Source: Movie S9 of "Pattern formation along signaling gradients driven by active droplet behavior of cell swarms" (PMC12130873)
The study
The authors spot Dictyostelium amoebae on lawns of their food bacteria (Klebsiella) on agar. The cells feed and advance into the lawn as a dense group, which the authors call a swarm. They image this feeding front live, track cells and compare the data with a physical model.

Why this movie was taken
To allow single cells to be followed by eye within the crowded swarm. Cells are AX2 with H2B-mCherry nuclei, also carrying an extrachromosomal GFP plasmid (pDM317) that gives variable GFP levels, so some cells are brighter than others. One greyscale panel, presumably GFP, apparently a side view with the floor at the bottom; bacteria are not visibly labelled. Probably light sheet imaging. Scale bar 50 µm. 371 frames; the clock runs from 00:00 to 01:32, read as hours:minutes (about 15 s per frame), although the caption says 1 h and mentions ticks rather than a bar.

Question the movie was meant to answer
How do individual cells move in different parts of the swarm?

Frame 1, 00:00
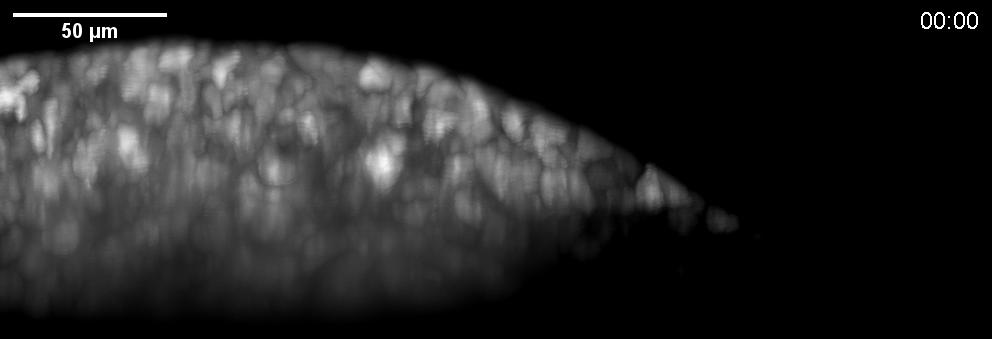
Dictyostelium amoebae feed by engulfing bacteria, crawling on actin-driven protrusions. In other work they are attracted to folate and other compounds that bacteria release, and because they also break down folate and eat its source, a dense group can sharpen the gradient it follows. Such a swarm can advance only if its edge cells keep reaching food, while cells behind are left with less to eat. The experiment asks whether individuals move differently at the edge and in the interior. Variable GFP, probably reflecting unequal plasmid copy number, makes single cells stand out among packed neighbours; brightness here reports expression, not activity.

At the start the swarm is already a multilayered mound, roughly 80–90 µm tall, thinning to a few cells at a tapered tip that is presumably the feeding front. The tip cells lie above a dark wedge over the floor, which may hold unlabelled bacteria, although signal lost with depth could contribute. Cells about 10 µm or more across press together beneath a smooth upper surface, with one or two small ones just ahead of the tip. In the interior, several bright cells are elongated top to bottom, perhaps squeezing between neighbours, though axial blur would stretch them similarly. One frame cannot show direction or speed.

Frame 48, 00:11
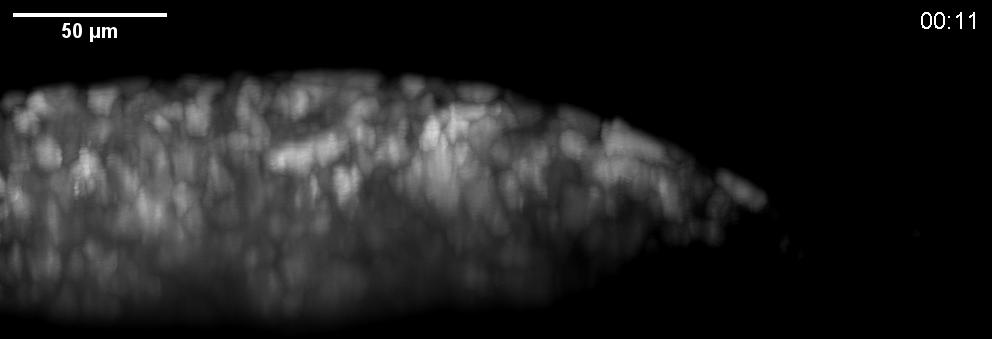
The swarm is advancing as a unit toward the tapered end, confirming that this is its front. The overhanging tip gained roughly 22–24 µm in 11 min, about 2 µm/min on average but unevenly: it hardly moved until about 00:03, then ran at nearly 3 µm/min, and slowed again by 00:11. The edge of the dark wedge beneath it also moved forward. From 00:01, one elongated cell stays at the tip, and cells on the slope just behind keep pace. Such persistence fits edge cells steering up an attractant gradient. The wedge is probably food being eaten from behind: in a companion recording with labelled bacteria, a bacterial wedge lies ahead of and beneath the front.

Interior cells move faster but less consistently. They shuffle at about 6 µm/min, while their net forward drift is only about 3 µm/min near the upper surface and 1 µm/min or less 30–50 µm down in mid-swarm. In other work, self-made gradients likewise guide a leading group strongly and leave followers undirected (PMC4794234). A very bright cell far behind the tip enters and leaves through the rear limit of the imaged field. The rear surface sinks about 12 µm and the crest shifts forward. Because the floor level and a speck in the food layer ahead stay put, mass seems to follow the front rather than the sample drifting.

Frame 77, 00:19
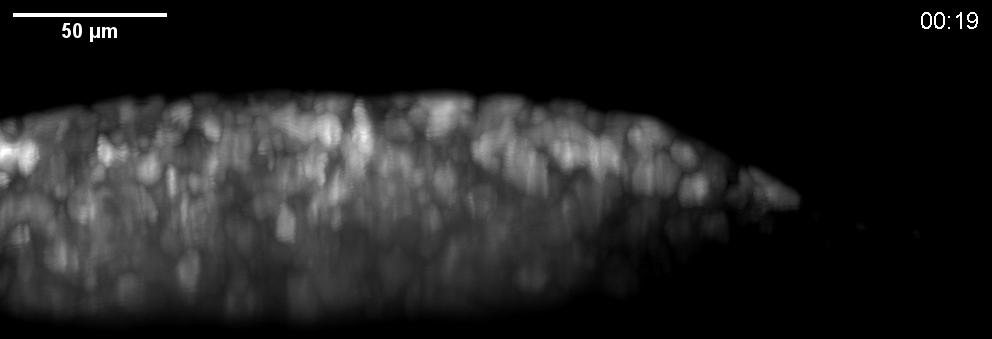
The swarm keeps advancing, its tip gaining about 11 µm in 8 min, roughly 1.4 µm/min. The cells at the front hold their order. What appears to be the same tip cell changes from a rod to a forward-pointing wedge, and a bright, rounded cell behind it keeps an almost constant distance from 00:14 onward. Front cells also move with little side-to-side shuffling, their local motion of about 2 µm/min barely exceeding the forward advance. Interior cells in the same swarm crawl two to three times faster, so the front is probably limited less by crawling ability than by how fast its cells clear food, or by adhesion and crowding.

Interior cells, by contrast, shuffle at about 5–6 µm/min and change neighbours, shape and depth within about a minute. Much of this motion cancels out: net forward drift is about 2–4 µm/min near the upper surface toward the rear but close to zero deep in mid-swarm. This fits fast crawling that is better guided near the top, though passage through the imaged plane adds to the turnover.

The crest and rear surface sink another 6–8 µm while the front shoulder fills out. Because the tip stays at the same height, simple vertical drift is a less likely explanation, and a net forward shift of cells more likely.

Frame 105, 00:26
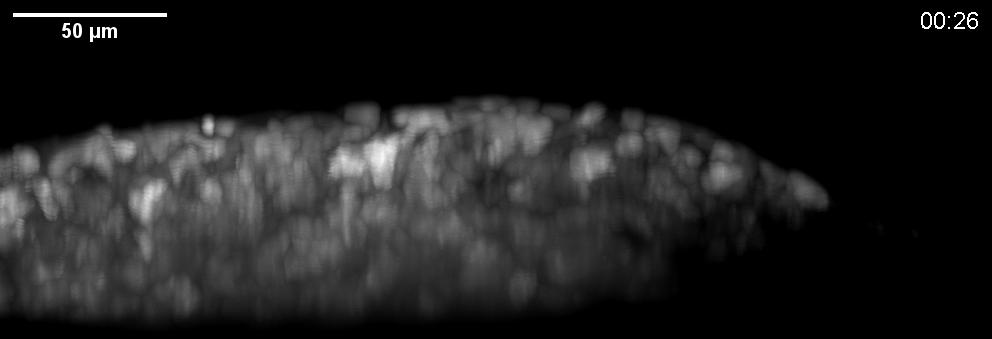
The swarm now advances at an almost constant pace rather than slowing further: its tip gains about 9–10 µm in 7 min, roughly 1.3 µm/min, in small, even steps. The edge of the dark wedge shifts forward about as far, which fits the front moving as quickly as its cells clear food, though bacteria remain unseen. What appear to be the same tip cell, now blunter, and the bright rounded cell about 35 µm behind it keep their spacing, so front cells still travel together.

In the upper interior, a bright group persists but its cells rearrange within about a minute; it may drift forward roughly 10 µm, suggesting slow net transport beneath the shuffling. Farther back, few cells can be followed.

The rear surface sinks another 10 µm or so as the crest moves forward and the front shoulder thickens, consistent with mass following the front. Individual cells now bulge from the once smoother top, perhaps crawling over neighbours or exposed by a thinning liquid film.

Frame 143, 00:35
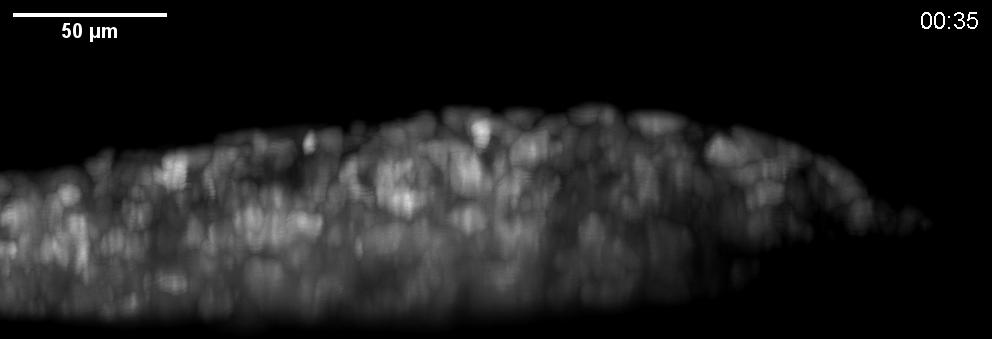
The swarm keeps advancing, its main tip gaining about 13 µm in 9 min (1.4 µm/min), while its edge is being rebuilt by other cells. From about 00:29 dim rounded cells show up in the dark wedge beneath the overhang. One crawls forward and upward at roughly 3 µm/min and by about 00:34 joins the underside of the tip, which argues that cells can move within the wedge. Faint bodies just ahead link into a strand with it, reaching a speck that had stayed in place since 00:00 and may be a lone amoeba in the food layer. Meanwhile the long-lived tip cell loses its distinct outline. The bright rounded cell behind the tip, if it is the same one, barely advances and rises toward the surface, so its gap to the tip widens from about 35 to 48 µm. Leading positions are therefore not permanent: cells coming from below can take them.

Some cells behind the crest look directed. From 00:30, a bright pair and a small bright cell near the upper surface crawl forward at roughly 3 µm/min, about twice the front's speed, while deeper cells still reshuffle. Together with the rear sinking another 8 µm and the crest shifting forward, this suggests rear cells resupply the front, perhaps guided by a weak gradient.

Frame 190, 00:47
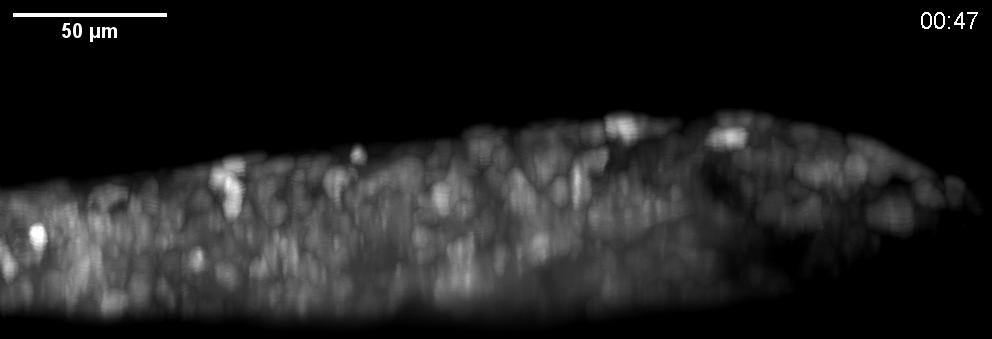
The swarm keeps eating forward: its faint leading bodies gain about 16 µm in 12 min (1.3–1.4 µm/min), while the denser cell-packed edge closes on them faster, at about 2 µm/min. The front is filling in, so these outliers probably mark edge slowed by the food layer. A rounded cell above the dark wedge travels at about front speed from 00:41.

The interior is clearly resupplying the front shoulder. One bright cell, followed without a break from 00:43, stretches into an arch, rises about 10 µm and moves forward at about 9 µm/min, ending just behind and below the crest. A second rises about 14 µm to the surface farther back and advances at 3–5 µm/min; it touches another bright cell near 00:44, so its starting point is uncertain. Such speeds support the idea that crawling ability does not limit the front. Near the rear surface, the bright pair and small cell average only about 1.4 µm/min with pauses, so their faster pace was a burst. Deep cells still reshuffle, though interior motion has eased to about 3.5–4 µm/min.

The rear sinks another 6 µm and the crest now sits over the front shoulder, consistent with continued forward redistribution.

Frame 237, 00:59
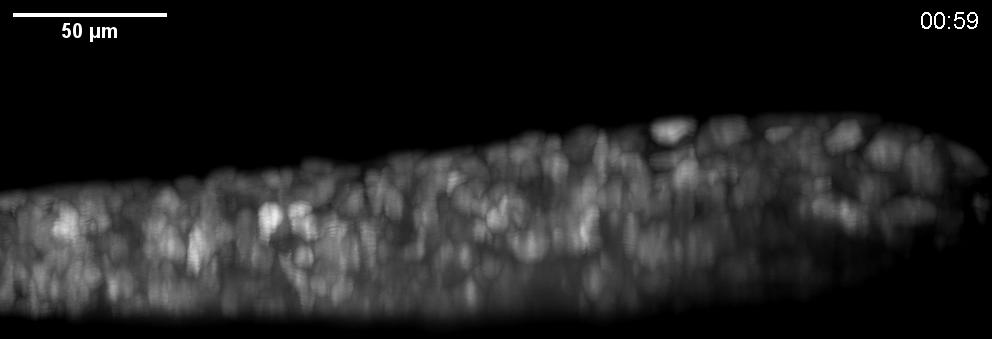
Cells are now delivering themselves to the swarm's feeding side from above. The bright cell just behind the crest at 00:47 crawls forward and down through the front shoulder, at about 8 µm/min until 00:49 and then more slowly, first stretched top to bottom and later lying along the upper border of the dark wedge, about 34 µm ahead and 24 µm lower. It can be followed continuously until about 00:55, then dims and merges with neighbours, so its final position is less certain. Its average, 3–4 µm/min, again exceeds the front's speed. This fits turnover, with surface cells descending toward food.

The packed edge gains roughly 1.5 µm/min before it reaches the end of the imaged field near 00:55–00:57, so front speed is no longer measurable. The cell above the wedge lags at about 0.8 µm/min, perhaps slowed by feeding or the bacterial layer.

The shoulder rises about 7 µm and the dim gap behind it fills in, while the rear sinks only 2–3 µm. A bright rear cell, if the same, drifts forward at about 1.2 µm/min while moving deeper, so interior cells mix vertically as well.

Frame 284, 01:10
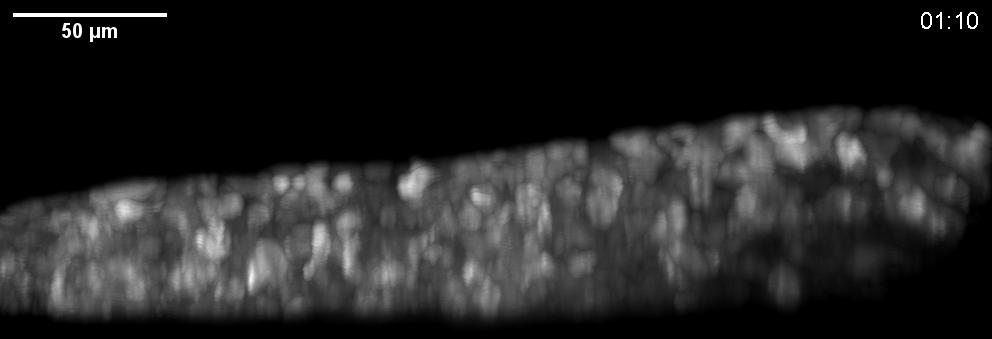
The swarm keeps passing cells forward along its upper side. A bright cell that is probably the same one throughout crawls along the surface behind the crest at about 5 µm/min until 01:03, then blends into a group. Another, farther back, rises and bulges from the surface while moving forward at about 3 µm/min. Deeper, a bright cell, if the same, averages only about 1.4 µm/min and sinks about 6 µm, becoming spindle-shaped by 01:06, probably by squeezing between neighbours.

Near the dark wedge, cells slow down. A bright group beneath the overhang moves at 4–5 µm/min until 01:03, then only about 1 µm/min, as expected of cells caught up in feeding or blocked by food. A rounded cell on the floor inside the wedge stays put from 01:03, perhaps attached or feeding; its visibility argues against complete signal loss there.

The crest rises 2–3 µm while the extreme rear sinks 5–6 µm, so the tail keeps thinning. With the tip at the field's edge, front speed remains unmeasurable.

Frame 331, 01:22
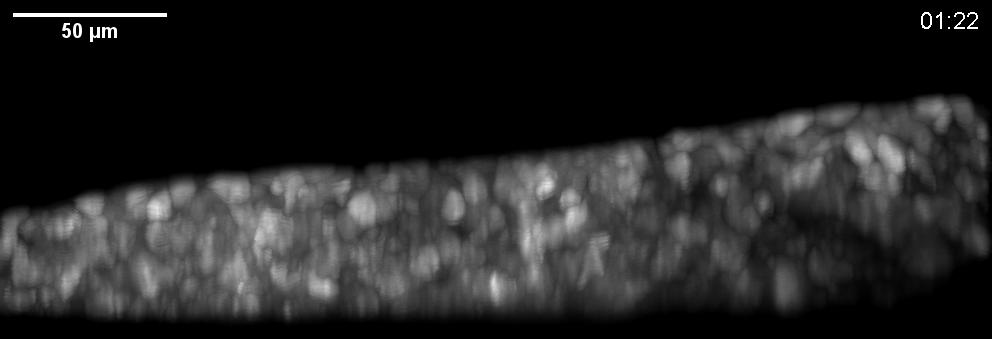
The swarm's front shoulder is filling with cells that hurry in and then slow. Two bright groups above the dark wedge move forward at about 3–4 µm/min (the leading one until 01:12, the trailing one until about 01:17, when it meets the first), then at about 0.5 µm/min, rearranging while holding their place. This repeats the slowing seen before 01:10, but higher up, so crowding behind a slower front is probably involved as well as feeding. Slowing is not final, though: the bright group beneath the overhang, nearly halted earlier, moves forward and down again at about 3 µm/min until 01:16, then holds at the field's edge.

Farther back, the bright cell that bulged from the surface no longer runs ahead. It averages about 1 µm/min and sinks roughly 8 µm below a surface that stays level. Neighbours have probably crawled over it, so fast surface travel appears temporary. Interior cells in general are calmer, shuffling at only about 2 µm/min behind the front shoulder.

The crest rises 3–4 µm and moves to the field's edge while the rear sinks only 1–3 µm, consistent with slower forward redistribution. The floor cell in the wedge stays put, now for 19 min, suggesting firm attachment or confinement.

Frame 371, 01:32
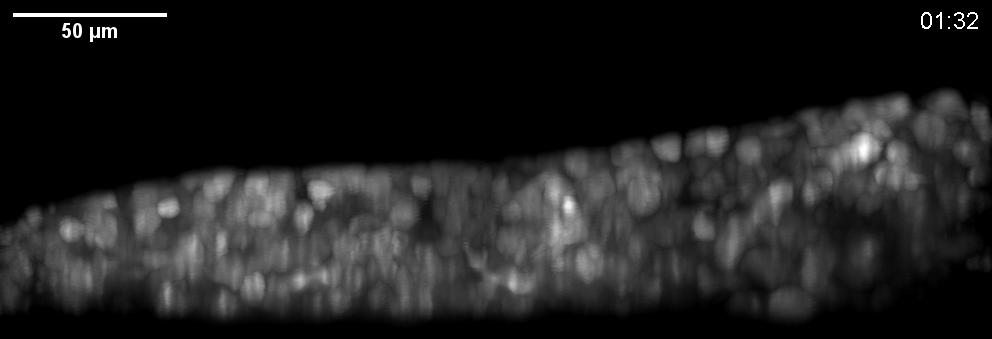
The swarm's cells have quietened. Interior shuffling is only about 2 µm/min and net forward drift is about 1 µm/min or less almost everywhere, close to zero at the rear, so forward resupply is fading. The brightest cell of the front shoulder changes shape but moves only 1–2 µm in 10 min, and a surface pair behind it stays within a few micrometres from 01:25. Crowding behind a food-limited front could restrain them, but cells far from the front slow too, so weaker attractant, hunger or stress from prolonged imaging may contribute. Some cells at the crest look rounder.

The rear is taking on a shape of its own. The middle of the rear half levels into a nearly flat shelf, 48–50 µm high, between the thinning tail and the steeper rise to the front. In a companion recording a similar shelf comes before a clump is left behind, so this may be an early step toward shedding, though no neck has formed here.

Some movement continues lower down: elongated cells line the dark wedge's trailing border, and one appears to climb forward at 2–3 µm/min after 01:30. More rounded cells become visible inside the wedge, either entering it or coming into the plane. The rear sinks only 2–4 µm.

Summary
Dictyostelium amoebae eat bacteria and probably follow bacterial attractants, so the swarm can keep advancing only while its front reaches food. At 00:00 it is a mound about 90 µm tall with an overhanging tip above a dark wedge, probably unlabelled bacteria: a companion recording with labelled bacteria shows such a wedge ahead of and beneath the front. The tip advances about 2 µm/min at first, in an uneven run, then about 1.4 µm/min from 00:11 to 00:35. Cells emerging beneath the overhang then join and rebuild the edge (00:29–00:35). The packed edge reaches the field's end near 00:55–00:57, ending front measurements.

Meanwhile the rear surface sinks about 50 µm and the crest shifts forward more than 200 µm, while the area beneath the upper surface changes by only about 5%, so cell mass is redistributed toward the front. Some cells travel forward faster than the front (00:43–01:16), then slow in or near the front shoulder. Interior crawling falls from about 6 to 2 µm/min over the movie. By 01:32 forward drift is weak and the rear has levelled into a shelf. Crowding behind a food-limited front, weaker attractant, hunger or imaging stress could contribute.

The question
The movie answers this largely for the early swarm. Front cells move slowly (about 2 µm/min) but nearly all of it forward, and keep their order until about 00:30 (compare 00:11 and 00:26), though leading positions later change. Interior cells crawl at 5–6 µm/min at first, yet advance little: about 2–4 µm/min near the upper surface and around zero to 1 µm/min deep in mid-swarm until 00:19. This matches the caption of a companion nuclear recording, which reports more directional movement at the top than at the floor, and other work in which self-made gradients guide leaders but not followers (PMC4794234). Near the upper surface and behind the crest, some cells make forward bursts of 3–9 µm/min (00:43–01:10), then slow among front cells or sink beneath neighbours.

Deep cells are blurred and cells leave the plane, so these regional averages describe local motion rather than complete tracks. Nuclear tracking in three dimensions would be needed for single-cell speed and directional bias by region.

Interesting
1. The crest outruns the tip: their separation shrinks from roughly 180 µm at 00:00 to about 80 µm at 00:47. Rear cells may pile up behind a front limited by food clearance, since interior cells crawl faster than the front advances. I am fairly sure of the shape change, less of the cause. Varying bacterial density while tracking nuclei would test it.

2. Interior cells slow about threefold, and a flat shelf appears in the rear half by 01:32. In a companion recording a similar shelf precedes a necked-off clump, so cells there may be losing the gradient and about to be left behind. Yet that swarm's front moved at about 6 µm/min, so imaging stress or thin food could explain the calm here. The slowing is clear, its cause is not; longer imaging at lower light dose with labelled bacteria would test it.

3. The wedge is not empty of amoebae: cells crawl out from beneath the overhang at 00:29–00:35, and one floor cell stays put from 01:03 to about 01:32. Some cells may tunnel and feed within the bacterial layer while others ride above it. The movement is clear, feeding is a guess; fluorescent bacteria and an actin or phagosome marker would test it.

